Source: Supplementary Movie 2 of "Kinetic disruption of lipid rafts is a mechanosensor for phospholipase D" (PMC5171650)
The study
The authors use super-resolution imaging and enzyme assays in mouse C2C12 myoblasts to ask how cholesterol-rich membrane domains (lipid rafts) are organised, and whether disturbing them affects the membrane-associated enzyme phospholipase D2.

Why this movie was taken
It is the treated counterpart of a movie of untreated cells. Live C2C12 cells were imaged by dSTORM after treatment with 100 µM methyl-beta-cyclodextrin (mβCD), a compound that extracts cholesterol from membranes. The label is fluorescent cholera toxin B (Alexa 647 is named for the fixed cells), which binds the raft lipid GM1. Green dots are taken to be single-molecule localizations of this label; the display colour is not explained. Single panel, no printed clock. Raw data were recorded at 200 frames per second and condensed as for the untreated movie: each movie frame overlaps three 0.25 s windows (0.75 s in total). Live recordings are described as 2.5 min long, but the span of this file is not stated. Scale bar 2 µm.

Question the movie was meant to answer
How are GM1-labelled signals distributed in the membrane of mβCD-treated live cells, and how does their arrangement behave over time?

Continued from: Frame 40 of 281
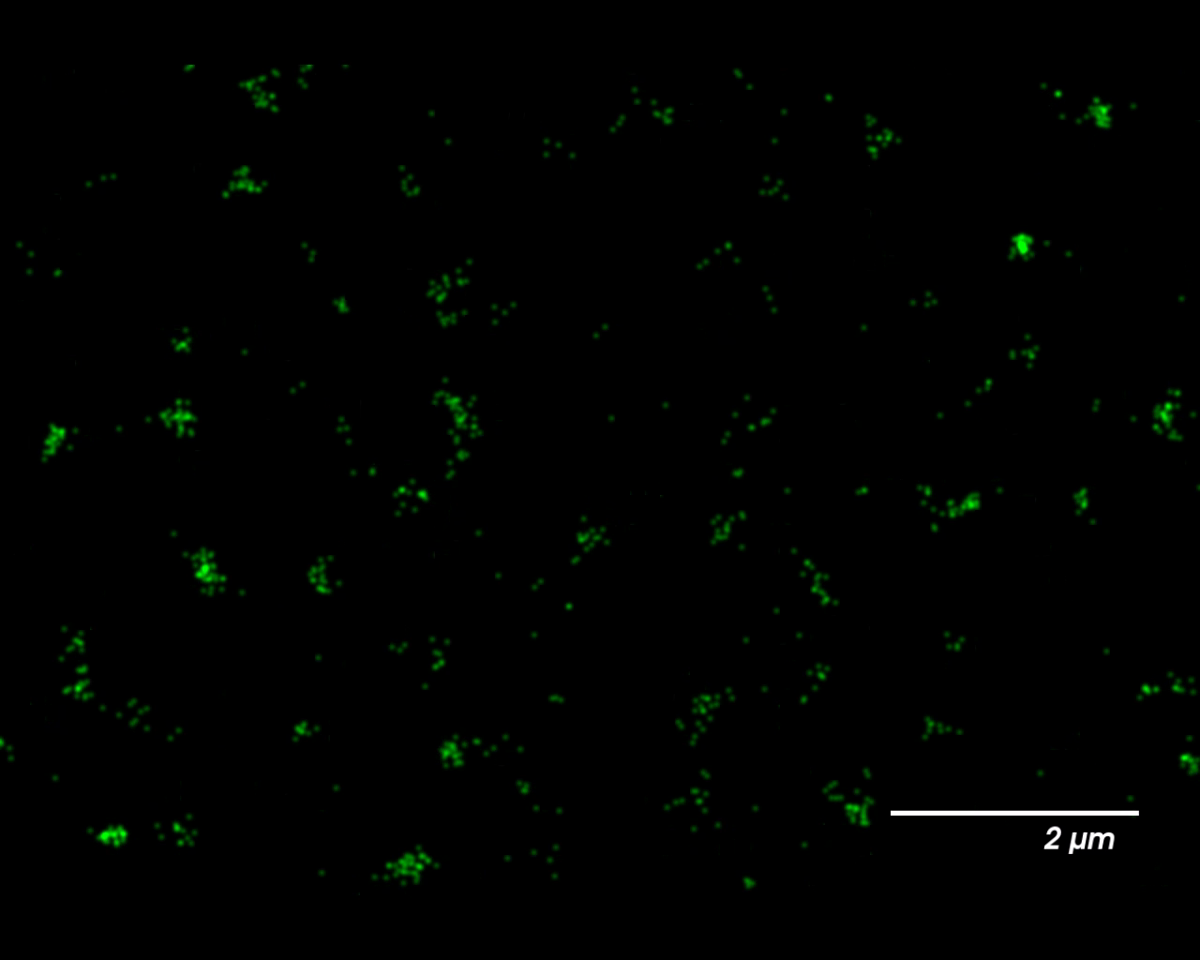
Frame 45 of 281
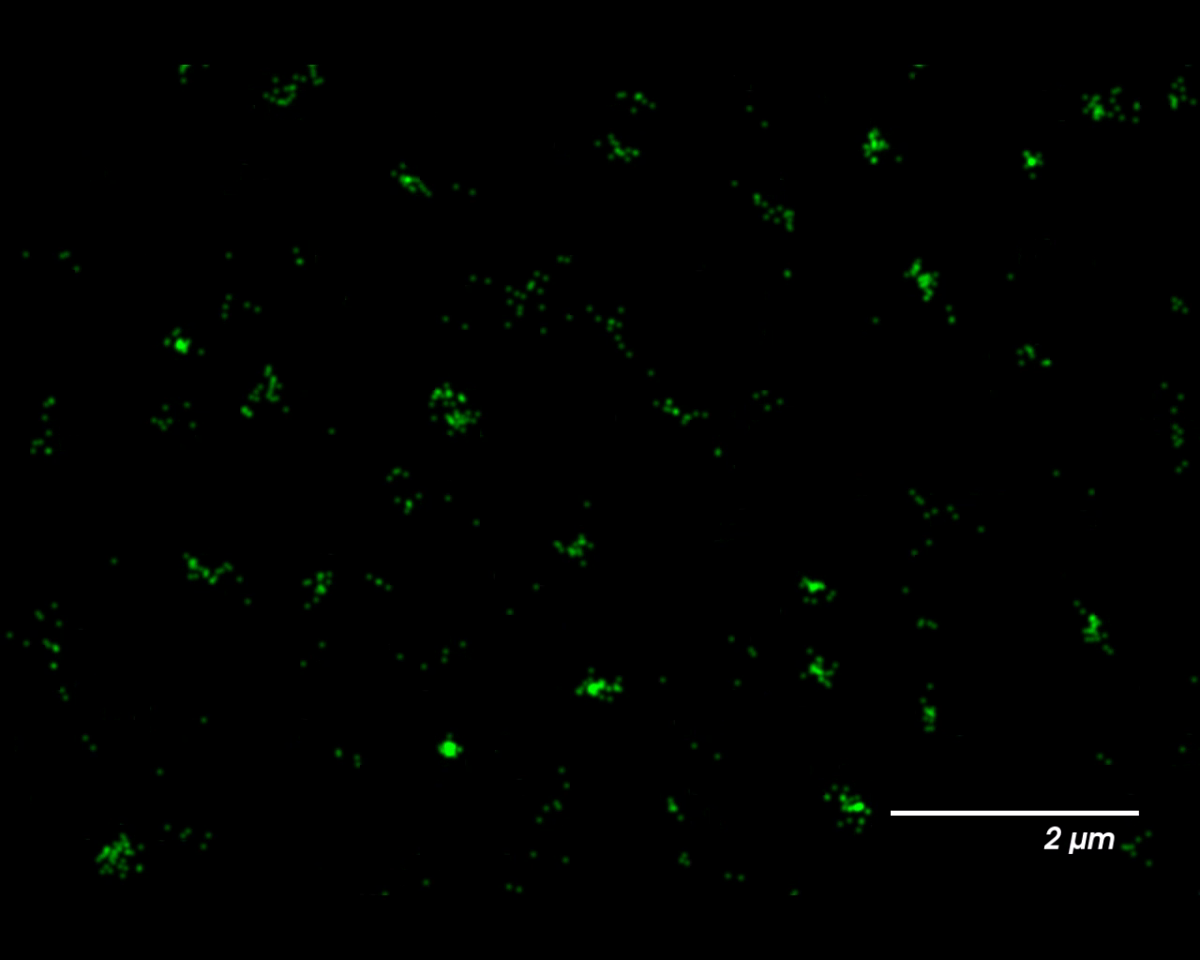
GM1–toxin complexes keep exchanging between trapped and mobile states, and confinement varies even at one site. The dense lower left-centre complex loses its side trail and contracts in place into a round spot about 0.2 µm across. The curved chain left of centre gathers into one cluster, then partly opens, while a compact group appears at lower centre from almost unlabelled membrane, through arrival or a toxin blinking on.

Release continues elsewhere: three dense left-hand groups loosen into strings or scattered localizations, so even lasting traps there are leaky. Near the lower-left corner, a tight cluster becomes a trail about 1 µm long reaching toward its neighbour's site, then regathers near its origin as a broader patch, again suggesting a trap that outlasts a visit. The membrane shows no net dispersal after mβCD.

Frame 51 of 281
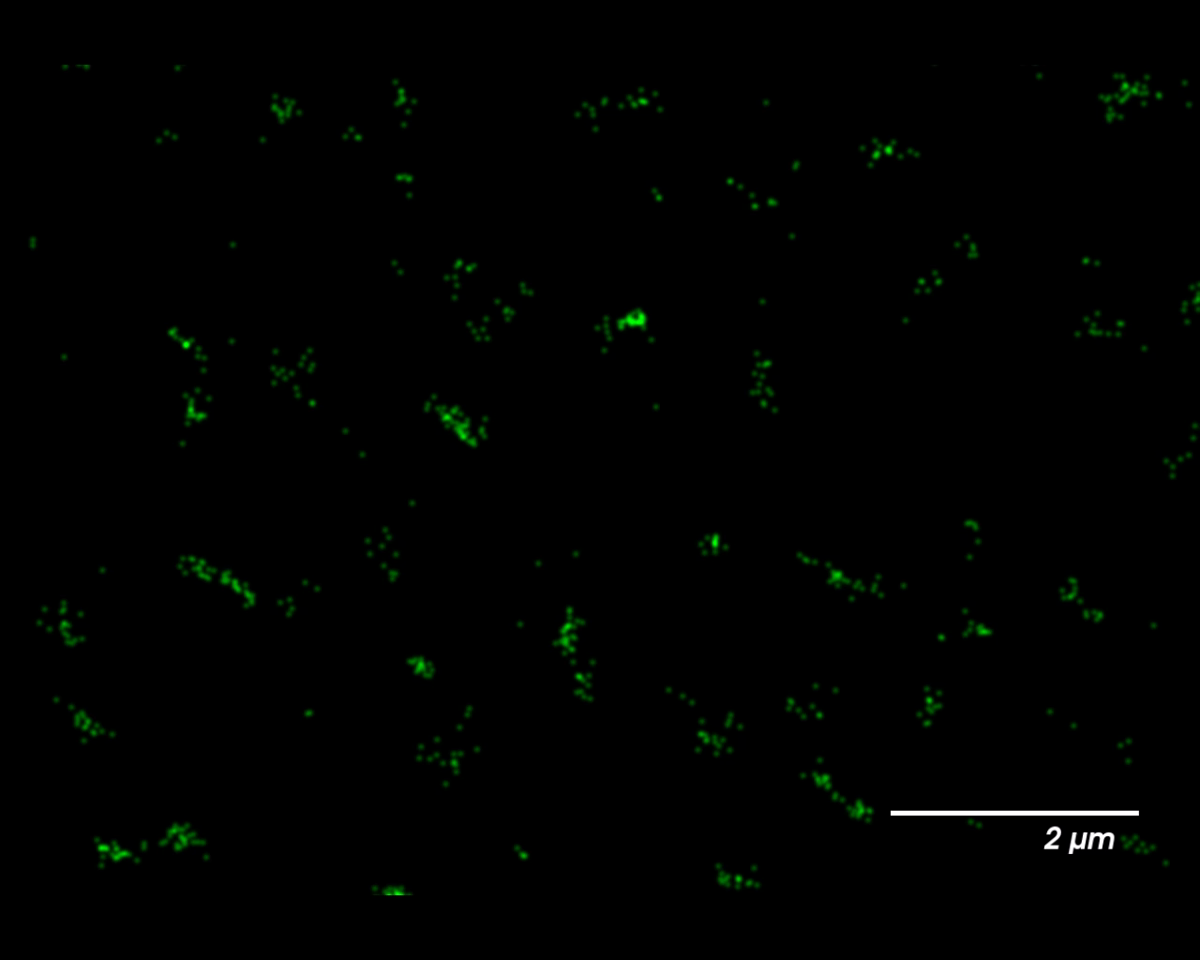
GM1–toxin confinement loosens at several sites over this interval, while some label stays near the same places. The round complex at lower left-centre, tightest last time, opens stepwise into scattered localizations, so its contraction was another brief stop. The dense group above and to its right holds first, then stretches to about 0.75 µm. On the left, a loose group condenses and then becomes a string of similar length. Near the upper right, one tight spot almost disappears, through escape or blinking.

Capture persists: a diffuse patch near the upper centre condenses into a hooked spot, and at lower left a second group builds up about 0.5 µm from a lasting one.

Several of the new strings run in roughly the same direction. Whole-field drift is unlikely, since other groups stay compact or stretch differently; shared cortical barriers could guide them, but chance is possible. Clustering across the whole field falls only slightly, from about 62% to 58% of label in dense spots, so this is not yet progressive dispersal.

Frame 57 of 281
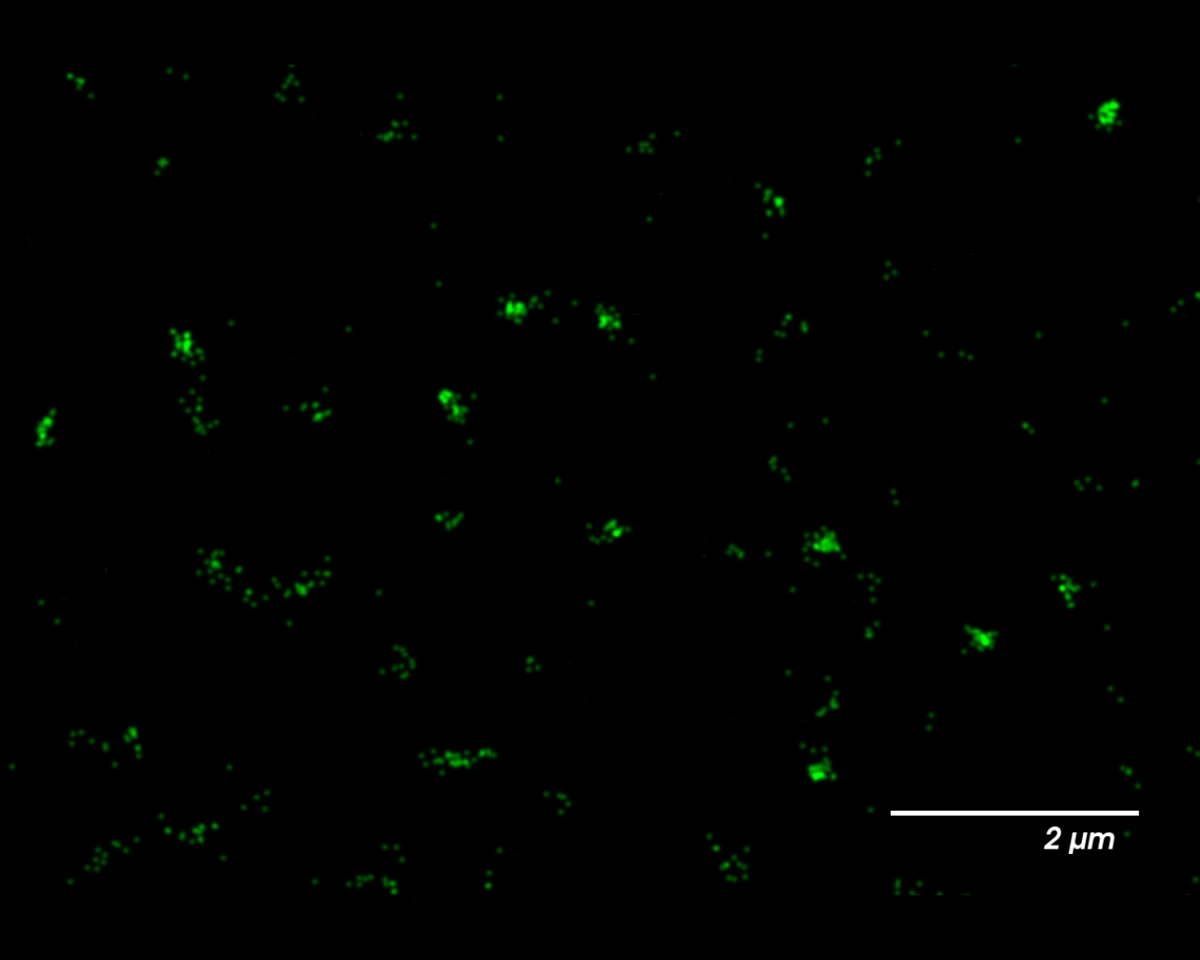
GM1–toxin confinement tightens at many sites, so the loosening in the previous interval was passing rather than progressive dispersal after mβCD. Clustering at short range rises by about half across the field, although total label is slowly falling. At upper right, a loose patch collapses into a very dense spot and stays compact. The string left of centre first gains a dense core with two tails, then loses the tails. Right of centre, a long string becomes a broad patch before condensing within its former area, and a string below it also ends as one compact spot. These stepwise contractions fit mobile complexes becoming confined better than fixed elongated domains. Several aligned strings have now vanished, weakening the idea that lasting cortical barriers oriented them.

Release still occurs. A loose group at lower left-centre condenses, then reopens to about 0.6 µm; the neighbouring pair near the lower-left corner spreads in turn, left member first. On the left, a string opens into a curved chain about 1.1 µm long. A cluster near the centre thins almost to nothing, while another appears at the left edge; blinking could explain either.

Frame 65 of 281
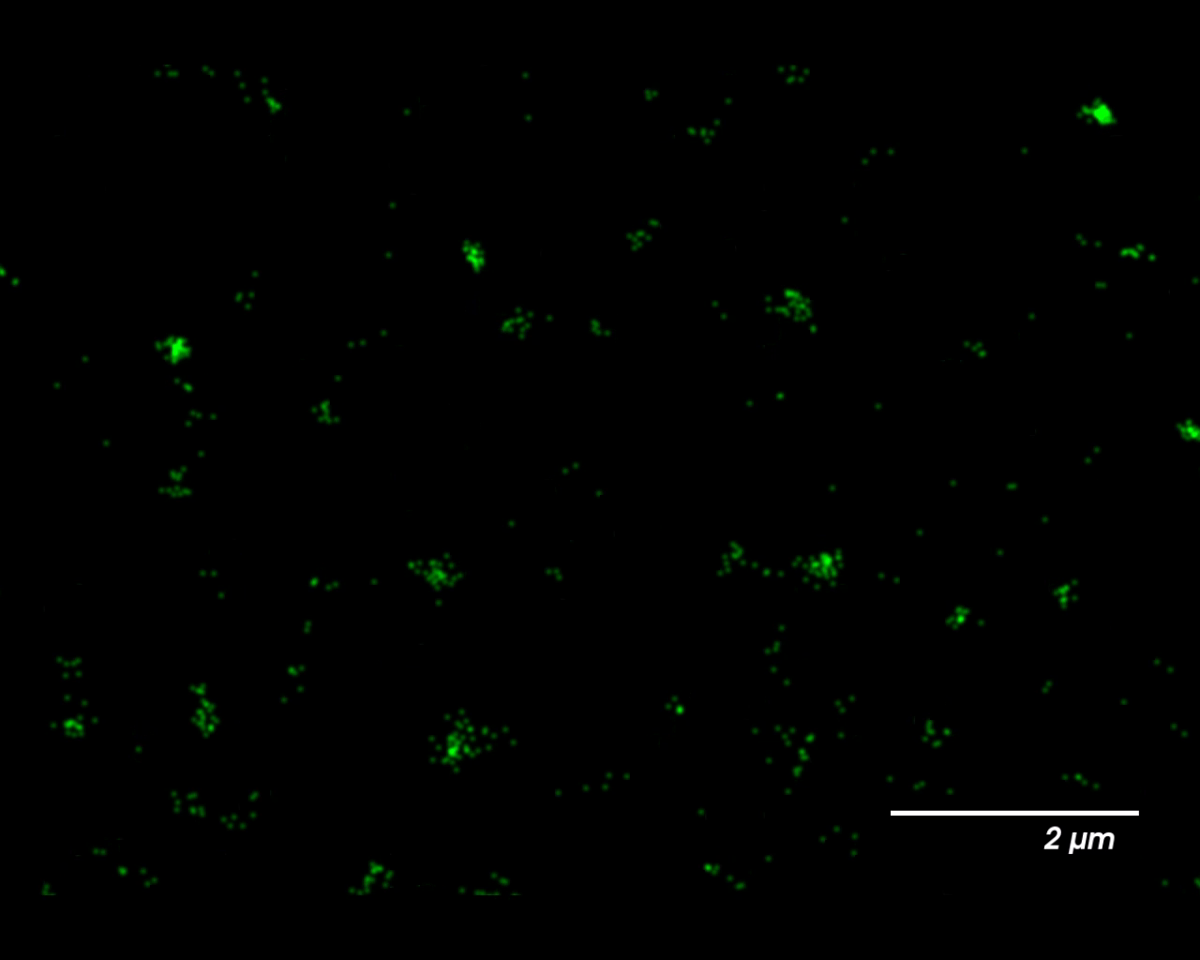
GM1–toxin complexes turn over at many sites while a few stay confined, so traps in the mβCD-treated membrane differ in stability. The upper-right spot remains dense throughout; the cluster right of centre also persists, though its position shifts about 0.2 µm, so its trap or the complex within it may drift slowly. The dense left-hand group loosens, then regathers in place.

Release is stepwise left of centre, where a compact cluster stretches, thins and is lost, and below the right-of-centre cluster, where another scatters. The curved left-hand chain gathers into a patch that later nearly vanishes. In the upper-centre pair, the left group spreads as a new spot condenses about 0.65 µm away, perhaps by transfer; its partner drops abruptly to a few localizations, better explained by blinking, bleaching or fast escape.

Total label is now about a third below its earlier peak while clusters stay compact, which fits bleaching better than rafts dispersing.

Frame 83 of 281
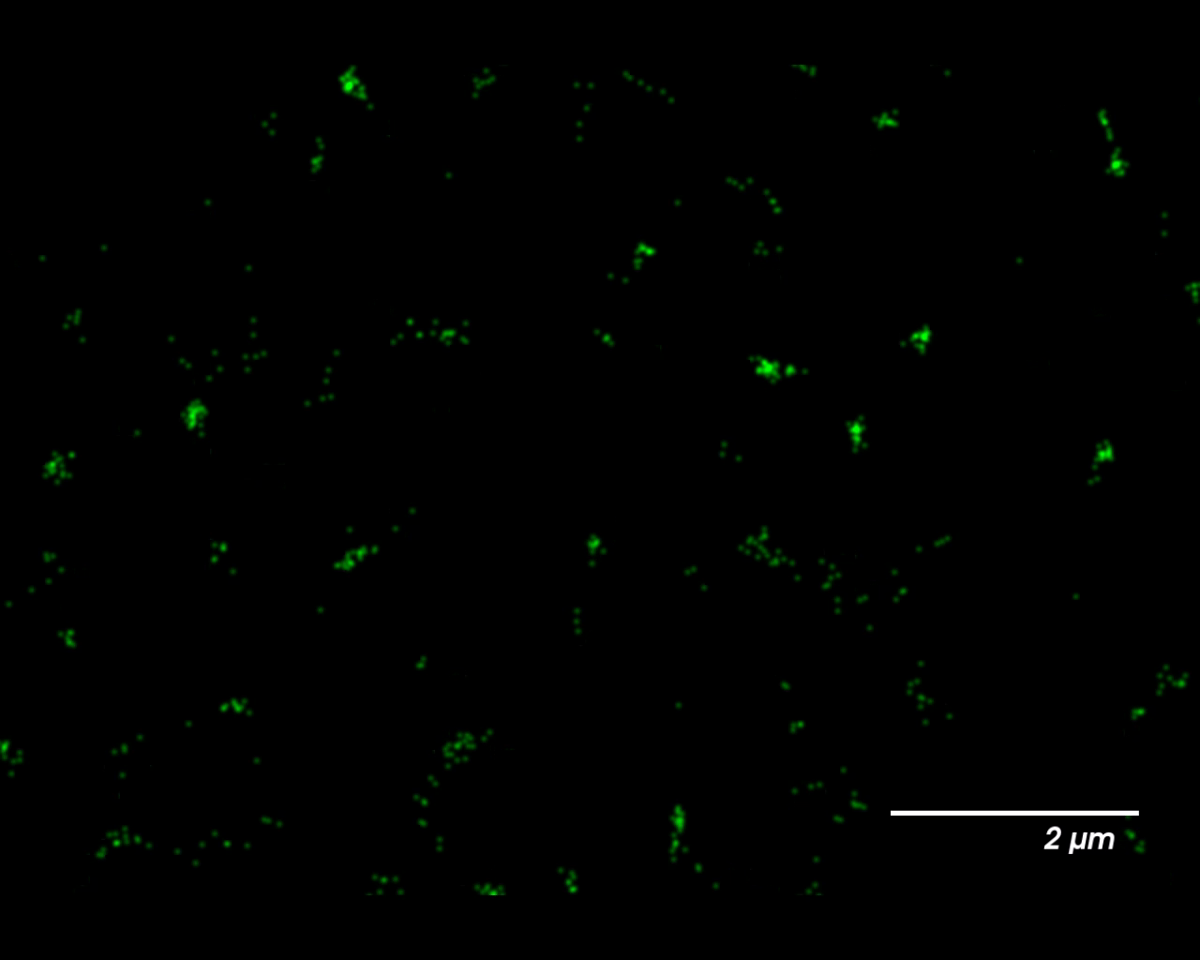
The longest-held GM1–toxin sites release their label for the first time. The dense left-hand complex stays within about 0.1 µm for most of the interval, as it has since the start, then loosens and extends a sparse trail. A compact spot finally appears along that trail's path, about 0.5 µm away, leaving scattered localizations near the old site. This order fits escape and recapture better than unrelated blinking. The upper-right complex stretches, scatters, then condenses about 0.4 µm from its starting point, with a tail still leading back there. Even long-lived traps in this membrane are therefore leaky.

The lower left-centre complex keeps its site longer: it contracts to a very dense spot, then reopens into a patch, ending with a curved tail. Capture continues to its right: a faint group in the right half becomes compact and shifts gradually by about 0.25 µm, so slow movement of the complex or its trap is possible. Several compact spots occupy the right half at the end, so release is again matched by capture, without net dispersal after mβCD.

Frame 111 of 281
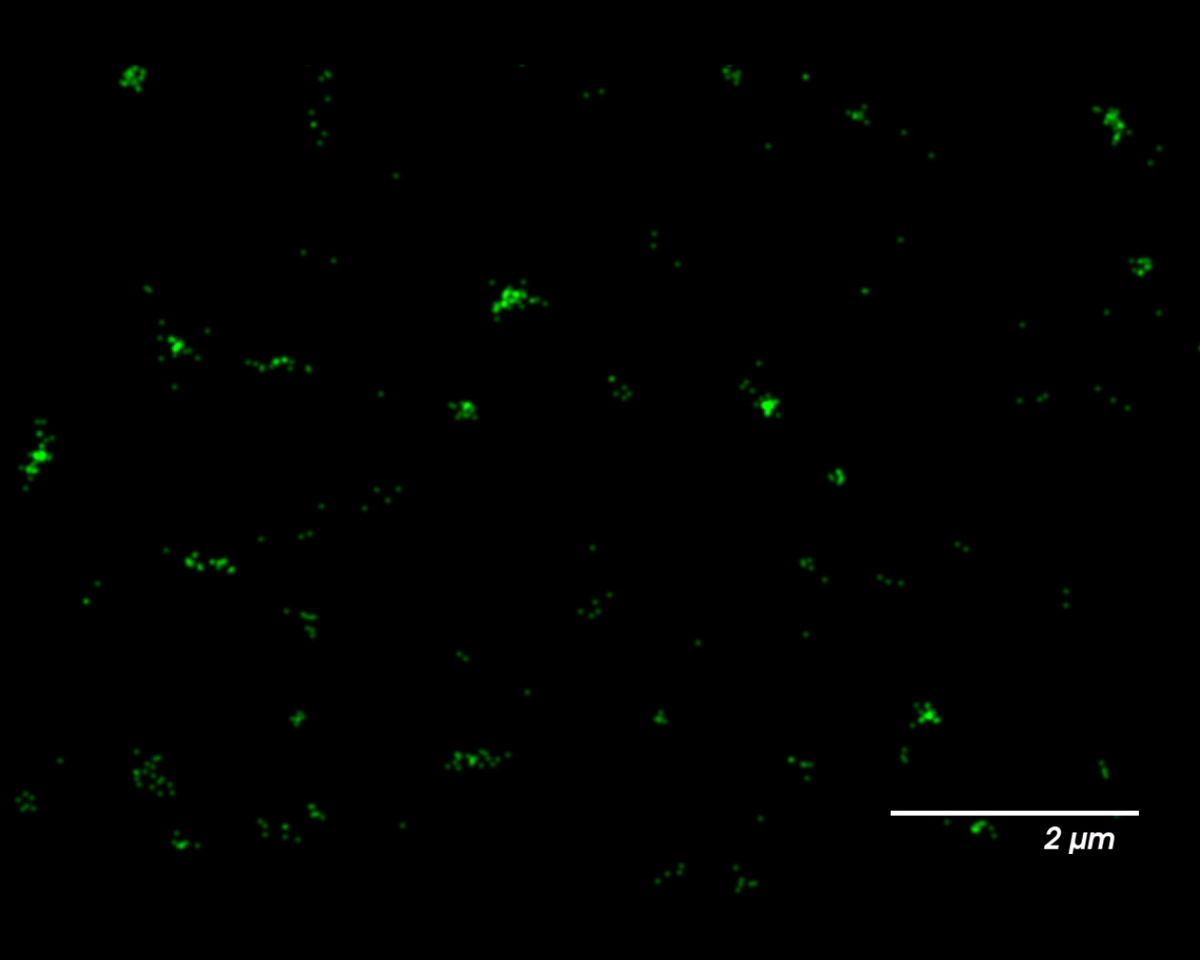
GM1–toxin complexes return to sites they have just left, so some membrane places capture label repeatedly after mβCD. On the left, the displaced complex thins while the long-held site about 0.6 µm above it refills. A trail briefly links the two, both carry label for several images, and finally only the original site remains. Hopping out and back fits this better than alternating blinking, though blinking is possible. The upper-right complex is also back at its old site by the next image and then stretches and regathers within a few hundred nanometres, so its exit looks like an excursion within a larger confinement region. The lower left-centre site, held since the start, empties for several images and then regains an elongated group within about 0.2 µm.

The loose left-edge group condenses, stays very dense over several images, loosens, and ends as a string about 0.5 µm long with a dense core. At lower centre, an elongated group extends into a narrow string about 1 µm long, then becomes a compact spot and a separate patch before scattering, as expected for mobile complexes.

Most compact spots in the right half dissolve early; the dense spot there now could be recapture or a new arrival. A dense lower-left group appears and vanishes abruptly, perhaps through blinking.

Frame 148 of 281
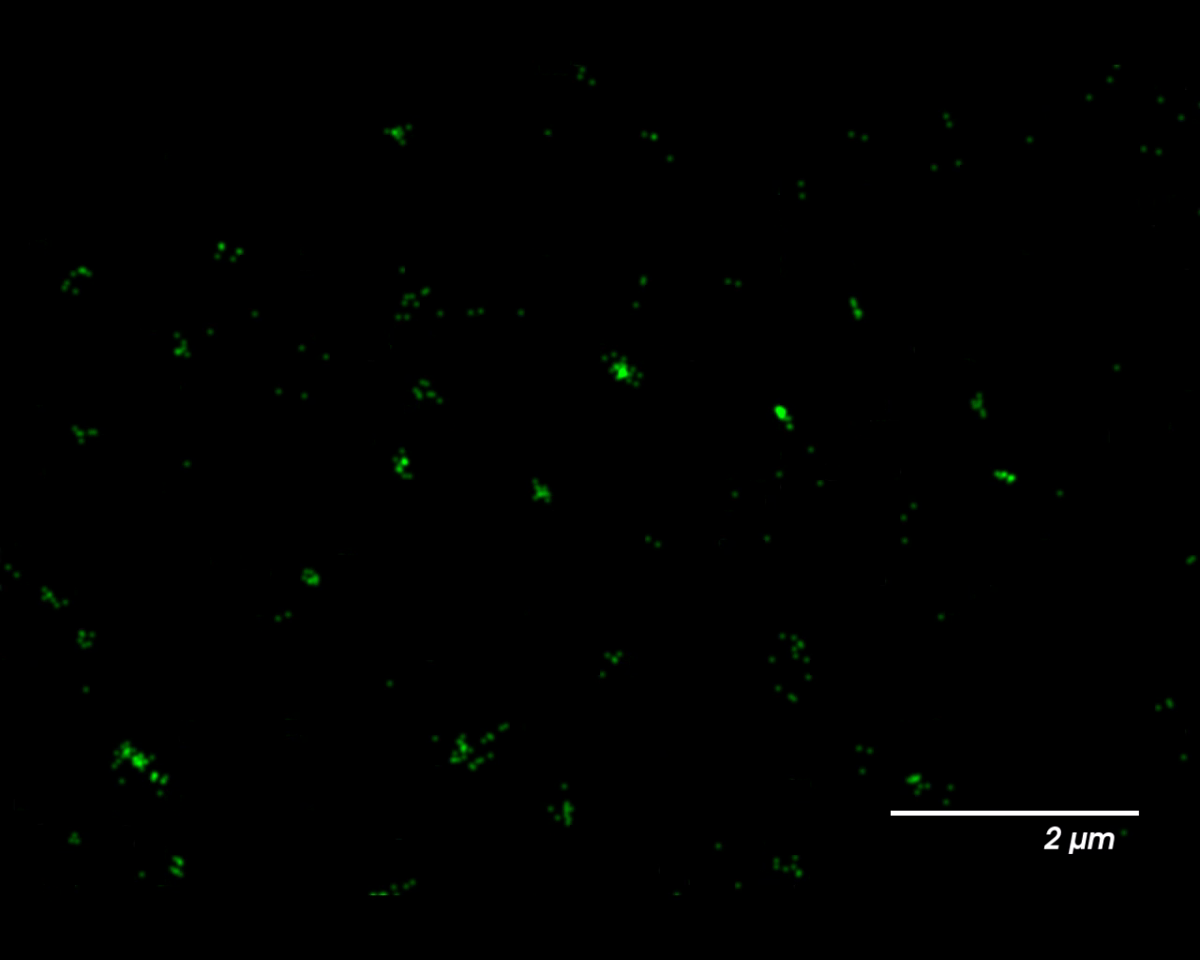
GM1–toxin complexes still alternate between tight and loose confinement, and the interval separates sites that are reoccupied from one that empties. In the lower left, a loose group condenses, holds, thins to a few localizations and then returns as an elongated cluster at nearly the same place. The site right of centre weakens for most of the interval, then becomes dense again within about 0.1 µm. These returns support traps that outlast a single visit after mβCD, although a toxin blinking off and on in place would look the same.

The upper-right complex contracts into a compact spot, then disappears; a few localizations show briefly there but it does not refill, so the larger confinement region I proposed there did not hold it. Escape, bleaching or internalization could each explain this.

On the left, a string contracts into a dense spot that persists before loosening and scattering. The site above it stays put, tightens sharply, then thins. Several other dense spots appear only briefly. About a quarter of the label is lost over the interval, yet what remains is as clustered as before, without clear net dispersal.

